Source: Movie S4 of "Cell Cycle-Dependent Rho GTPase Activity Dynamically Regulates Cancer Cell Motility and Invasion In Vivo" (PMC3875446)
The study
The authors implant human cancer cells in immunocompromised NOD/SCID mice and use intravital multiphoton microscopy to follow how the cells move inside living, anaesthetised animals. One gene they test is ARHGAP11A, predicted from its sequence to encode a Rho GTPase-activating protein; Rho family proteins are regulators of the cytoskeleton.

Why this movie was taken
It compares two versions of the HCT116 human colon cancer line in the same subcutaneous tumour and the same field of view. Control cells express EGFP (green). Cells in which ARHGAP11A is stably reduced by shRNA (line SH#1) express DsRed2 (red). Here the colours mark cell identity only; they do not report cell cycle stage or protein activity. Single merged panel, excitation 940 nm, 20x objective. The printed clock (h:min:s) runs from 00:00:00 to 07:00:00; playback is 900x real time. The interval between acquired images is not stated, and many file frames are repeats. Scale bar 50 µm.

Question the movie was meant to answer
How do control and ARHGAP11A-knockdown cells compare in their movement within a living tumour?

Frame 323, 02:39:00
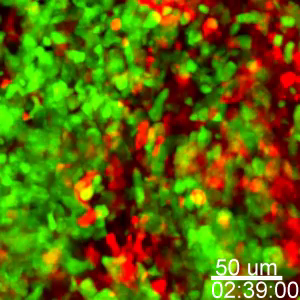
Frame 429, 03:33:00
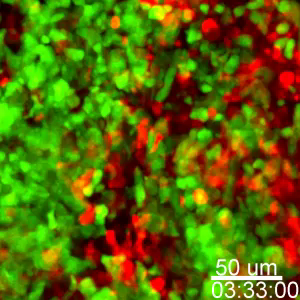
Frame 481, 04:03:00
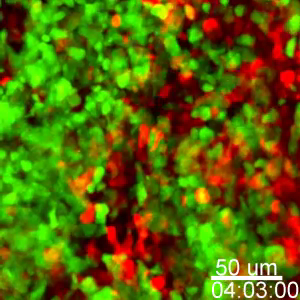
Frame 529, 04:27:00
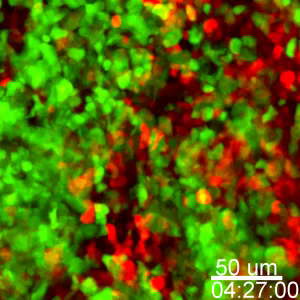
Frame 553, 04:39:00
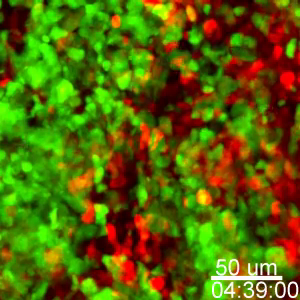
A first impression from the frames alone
Mixed single file: a control leader and two knockdown followers leave the gap by one route at similar speed. Frames show a slender control cell sliding lengthwise out of the gap. Two compact knockdown cells then follow the same heading past still neighbours, at roughly 1 µm per minute, and all three crowd at the exit. The order is kept although the lines differ in ARHGAP11A level. Known: carcinoma cells can stream along collagen fibres. Inference: a shared fibre, cleft or vessel wall may set speed more than genotype does, or the control leader may open the way. The file contains only one leader, so whether knockdown cells can lead is untested.

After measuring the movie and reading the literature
Normal and knockdown tumour cells share a lane
In one living mouse tumour, one normal cancer cell and then two ARHGAP11A-depleted cells passed in single file along the same narrow lane, and a second lane seems to carry both kinds too, but what makes the lane or drives the cells was not visible.

What cannot be tested comes first: this movie has no collagen, vessel or depth signal, so the cause of the shared route stays open.

The first reader saw a control cell leave a dim gap, followed by two ARHGAP11A-knockdown cells. The pixels bear this out for one file of three cells. A kymograph along the route shows one green and two red diagonals in strict order. Paths moved aside by 14 px or more do not show them, and most neighbours there stay put. Drift is at most 4.5 px against runs of 40-50 px.

The speeds need correcting. The control cell's front crept at 0.21 um/min and took about 138 min over a stretch that its rear covered in 34 min and the knockdown cells in 31 and 23 min. Only in the last hour do the three move alike, at 0.6-0.8 um/min on average. The red bodies are about 9 um across and leave the tip of a long red cell whose area returns to about 430 px both times. This argues against shed fragments but, without depth, does not exclude them.

The single-leader claim is weakened. A small red speck climbed the lane before the control cell, though it may not be a whole cell. A second lane shows green and red by turns, some red ahead, but I did not follow those cells singly and the frames are crowded. All 27 straight movers, 10 red and 17 green, head up the image; scrambling time abolishes this, which rules out tracker bias only. Repeated passages cluster in lanes more than independent ones would, by an amount inflated where dim tissue reveals movers.

I favour a shared low-resistance route with a common drive, at 55%. This is inference. Path opening by the control cell remains a fair rival: it fits the slow entry and quick followers, and one file cannot separate the two. Slow flow or tissue pressure could also supply the heading.

Fig. 6E plots this field's tracks in two panels and compares mean speeds. The passages I read mention streaming elsewhere, but no mixed files. Mixed files led by invasive cells on matrix tracks are known in zebrafish (PMC4542310), and alternating files on fibres in breast tumours (PMC8234170). The other three movies lack the second genotype; Movie S3 hints at a common heading (8 of 9 movers).

So this is a genuine single case of a familiar behaviour. Whether knockdown changes lane entry or lane speed was not measured.

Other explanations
1. The control leader opened the lane, about 20%. For: slow control front (138 min), then quick followers (31 and 23 min); red 1 abuts the green rear. Against: the green rear sped up in the same hour as the reds; a red speck had already passed; red seems to precede green in a second lane. Needed test: many files scored for leader genotype; only 1 was fully tracked here.
2. Passive streaming alone (slow blood, lymph or interstitial flow, or tissue pressure), about 18%; it overlaps the best explanation. For: 27 of 27 movers share a heading; the authors mention 'streaming movement with blood flow' for tumour centres. Against: about 1 um/min, with elongation and pauses, is unlike free flow (inference). Needed test: vessel or flow label; absent.
3. Fragments budding from the long red cell, or host phagocytes holding DsRed2, about 5%. For: compact bodies leave its tip. Against: its area returns to about 430 px both times. Depth unseen, so not excluded.
4. Drift, focus or compression artefact, about 2%. Neighbours stay in place, drift is at most 4.5 px, scrambling removes the heading. Reused or blended frames blur single-step speeds only.

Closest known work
Nearest opened: PMC4542310 (passages), zebrafish melanoma xenografts, where invasive cells lead files of poorly invasive cells along collagen/fibronectin tracks. Same: mixed files in vivo. Differs: different lines, leader role and matrix tested.
PMC8234170 (passages): streaming breast tumour cells use thin collagen fibres in vivo and alternate with macrophages. Differs: fibres seen, partner is a macrophage.
PMC9343607 (passages): isogenic 4T1/67NR cooperative invasion, mainly spheroids; leaders need invadopodia.
Not opened, search summaries only: PMC5437311, PMC6176993, PMC4782997. PMC3875446 is the source.
Left as new: one instance of a control cell and two ARHGAP11A-knockdown cells in one file in a mouse tumour. One search on ARHGAP11A and leaders returned nothing on mixed files.

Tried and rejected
Drift or focus artefact; off-lane kymographs as negative control; fragmentation of the red parent, made unlikely but not excluded; tracker bias, by time scrambling; 'only one leader', weakened rather than disproved. Results against my reading: control front about four times slower than followers; second lane not confirmed cell by cell; the Movie S3 tracker sample is small, 9 movers.

